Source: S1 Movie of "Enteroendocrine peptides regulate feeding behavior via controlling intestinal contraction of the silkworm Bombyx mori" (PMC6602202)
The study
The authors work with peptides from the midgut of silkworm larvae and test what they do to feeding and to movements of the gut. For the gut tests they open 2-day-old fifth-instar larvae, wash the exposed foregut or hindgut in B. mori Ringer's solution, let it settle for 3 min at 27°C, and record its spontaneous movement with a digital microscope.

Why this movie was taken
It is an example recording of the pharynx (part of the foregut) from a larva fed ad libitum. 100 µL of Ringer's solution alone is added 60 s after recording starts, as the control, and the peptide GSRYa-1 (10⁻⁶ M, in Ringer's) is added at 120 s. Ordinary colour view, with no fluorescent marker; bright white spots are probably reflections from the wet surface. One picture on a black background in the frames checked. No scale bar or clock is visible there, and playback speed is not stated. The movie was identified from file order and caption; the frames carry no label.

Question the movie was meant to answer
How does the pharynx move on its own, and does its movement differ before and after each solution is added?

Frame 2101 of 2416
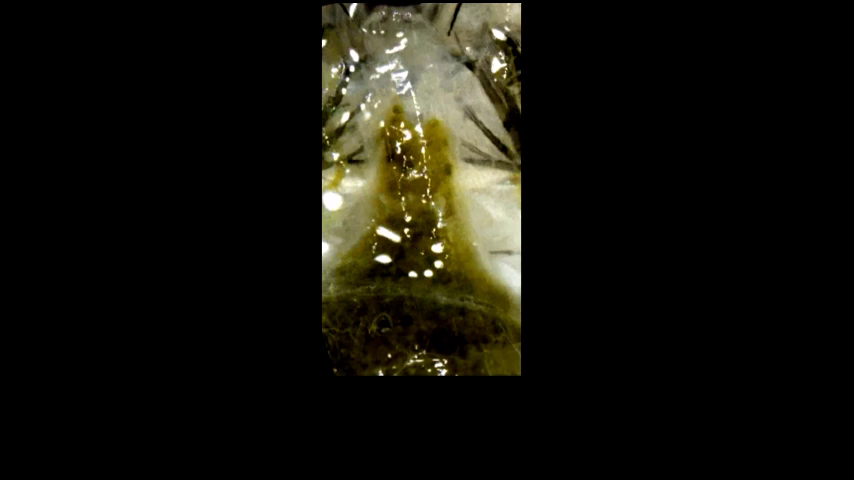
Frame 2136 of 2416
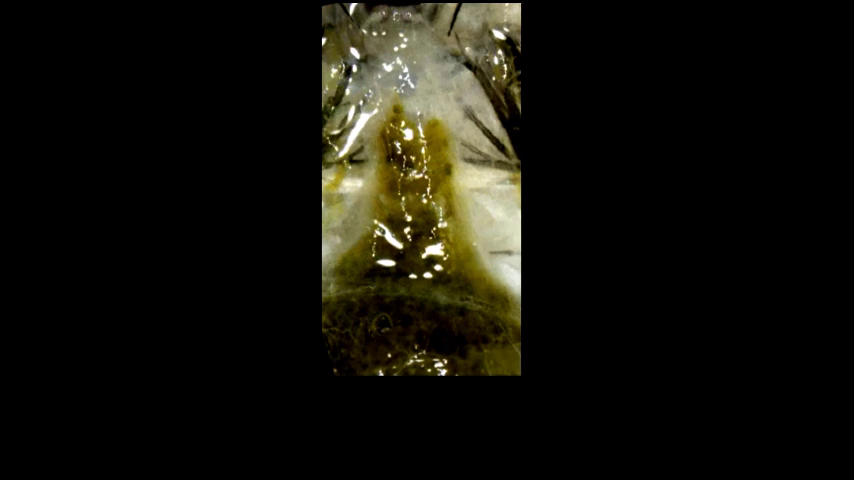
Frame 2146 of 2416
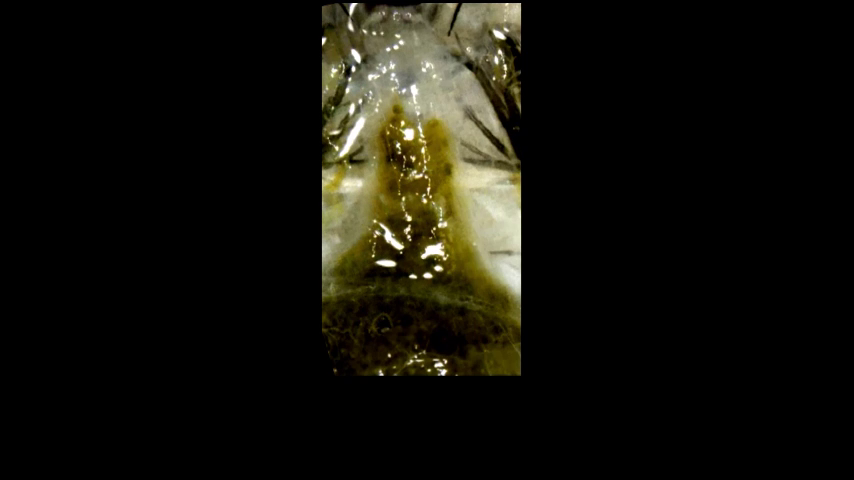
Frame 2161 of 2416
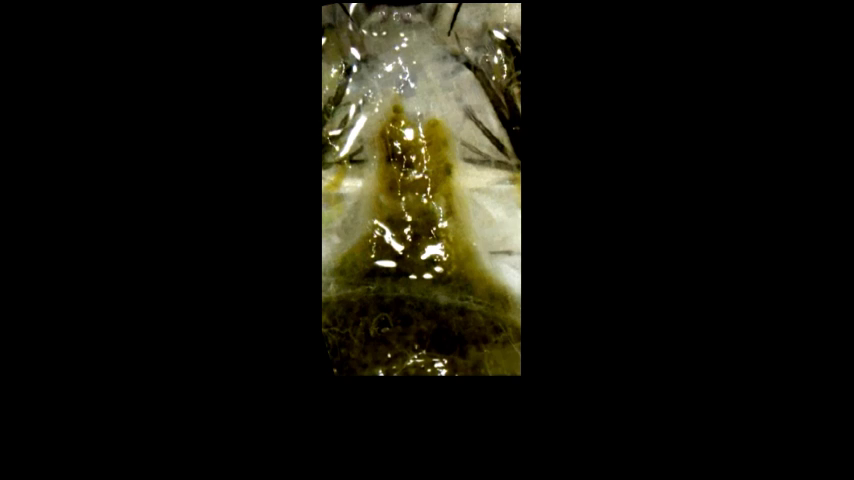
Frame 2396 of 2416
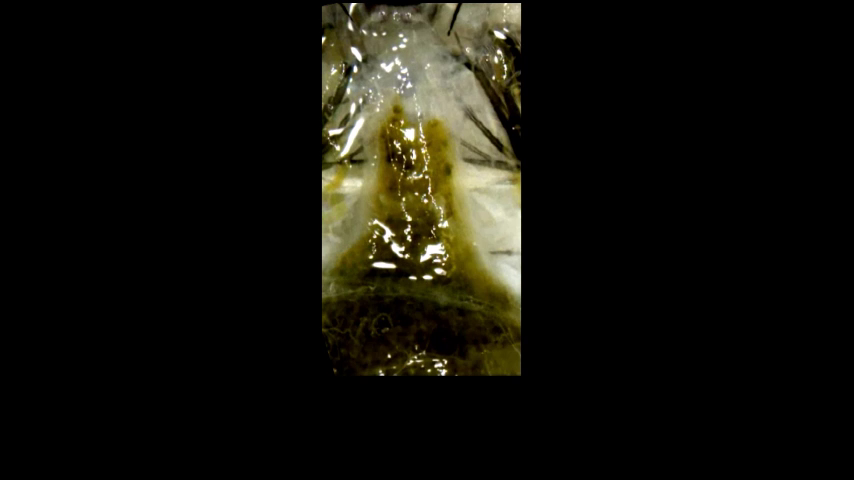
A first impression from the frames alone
Full pharyngeal strokes stop within seconds of the second addition but not after the first. Seen: the pharynx cycles with full swing from the start to about frame 2160. After the second flood (about 2066) it completes one more cycle, begins to open near 2171, stalls, and looks almost the same at 2195, 2263, 2332, 2396 and 2401. At the same delay after the first flood (for example 481, 549 and 618) it takes clearly different shapes and keeps cycling. Inference: the second fluid, by timing GSRYa-1, does something Ringer's alone did not. The two floods leave similar drainage curves in the kymograph, so the mechanical disturbance was roughly comparable. This is one preparation, with no washout and no late second Ringer's control, so fatigue or repeated soaking stays open.

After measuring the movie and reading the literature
Gut peptide shrinks silkworm throat strokes within seconds
In one opened silkworm larva, the big squeezing strokes of the pharynx shrank within about three seconds of the second solution (a gut peptide, according to the legend) to a faint, fading beat, which plain saline had not caused; the paper itself reports and plots this.

First, what could not be tested: no movie shows a pharynx given Ringer's twice, there is no washout, and nothing records nerve or muscle. The clip is one animal, with about 11 s after the second fluid.

Within that limit the first reader saw correctly. The pharynx opens and closes in large regular strokes. I followed one movement pattern, learned only from frames between the floods. Of 47 strokes there, 46 exceeded half the median swing. After the second flood came one full stroke, at frame 2146, and no more. At the matching delay after the first flood the signal had an SD of 916; after the second it was 110. The loss took about 80 frames, under 3 s if the floods are 60 s apart as the legend says.

The pharynx does not fall silent, however. It settles part way open and keeps five small beats at 10-17% of the earlier swing, shrinking as they go. They exceed red noise and appear in 7 of 55 image tiles, all at the pharynx, so they are neither camera shake nor compression. Their interval, about 43 frames, is slower than the 29-34 just before but close to that seen soon after Ringer's.

Some measurements speak against a clean story. Swing slid about 9% before the peptide, one stroke was weak, and one cycle hesitated. Optical flow shows a smaller fall than the stroke signal. These keep fatigue alive in the movie alone.

The paper supplies what the movie lacks. Its Methods include Ringer's followed by Ringer's, and it reports vehicle at 100% and near-zero stroke frequency at 10^-6 M in fed larvae, five per dose. Fig 5F shows no such inhibition in non-fed pharynx, which argues against a handling effect. I therefore accept the interpretation, resting on the paper's data and not mine.

It is also the paper's own finding. The movie legend states it and Fig 5C plots it, apparently from this recording, down to the small surviving oscillation. Strokes below half amplitude are left out of the paper's count, so that beat is scored as no contraction.

What remains is small: in this animal a fall reported as frequency is largely a fall in stroke size. Separate effects on rate and force are already described in locust foregut for another modulator. Whether a rhythm source still runs, and where the peptide acts, is untested.

Movies with allatotropin show a partial loss in ileum and a late, confounded decline in a whole larva. They are not repeats. Searches found nothing closer than the source paper. Interest is low.

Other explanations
1. Fatigue or repeated soaking, about 4%. For: swing slid about 9%, one stroke of 47 was weak, one cycle hesitated. Against: rate was rising, strokes just before the flood were still 1937-2098, and the paper's vehicle group stayed at 100%.
2. Mechanical or thermal shock from the drop, about 2%. For: the first drop was followed by one slow cycle (65 frames). Against: strokes returned at once, with larger measured swings; vehicle group.
3. Optical artefact, below 2%. The glints change after each flood, so absolute size is uncertain, and flow gives a smaller drop. Against: frames 2196-2391 show a visibly fixed shape, and duplicate frames are scattered through the movie.
4. Rhythm source itself stopped, residual being passive or transmitted movement: about 35% as a rival to the persisting-rhythm reading. For: it decays and is slower than the preceding strokes. Against: it is above red noise and confined to the pharynx, and Fig 5C shows fine oscillation through most of the next minute.

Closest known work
PMC6602202 (opened, source): same movie, same effect. Nothing of the main finding is new; left over is only the measured split between swing (10-17%) and beat interval (about 43 frames), itself visible in Fig 5C.
PMC3429060 (opened, passages): locust foregut. Octopamine abolishes the frontal ganglion rhythm, and it cites earlier work in which octopamine raised frequency but lowered amplitude of foregut contraction. So splitting rate from force in insect foregut is a known kind; different modulator, species and method.
PMC12928595 (opened, passages): Aedes RYamide; cites the source for pharynx and ileum in fed silkworms.
PMC8897000, PMC11816307, PMC5576490 (abstracts only): lobster heart myosuppressin; RYamide-like peptides in C. elegans.

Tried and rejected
Frozen or spliced frames: duplicates are scattered, so they do not explain the stop. Compression pulses: 60-frame steps appear in head and wall too and differ from the 43-frame beat. Noise: rejected by red-noise surrogates. Whole-picture motion: rejected, 7 of 55 tiles, all at the pharynx. Optical flow as the size measure: right direction, smaller drop, probably non-linear on glints; reported as evidence against a precise size. S2: upper-region median motion only 6.69 to 5.34, with weaker swings just after the flood. S4: 0.69 to 0.19, late, with animal movement and lighting shifts. I could not count the Fig 5C residual oscillations reliably at its resolution.

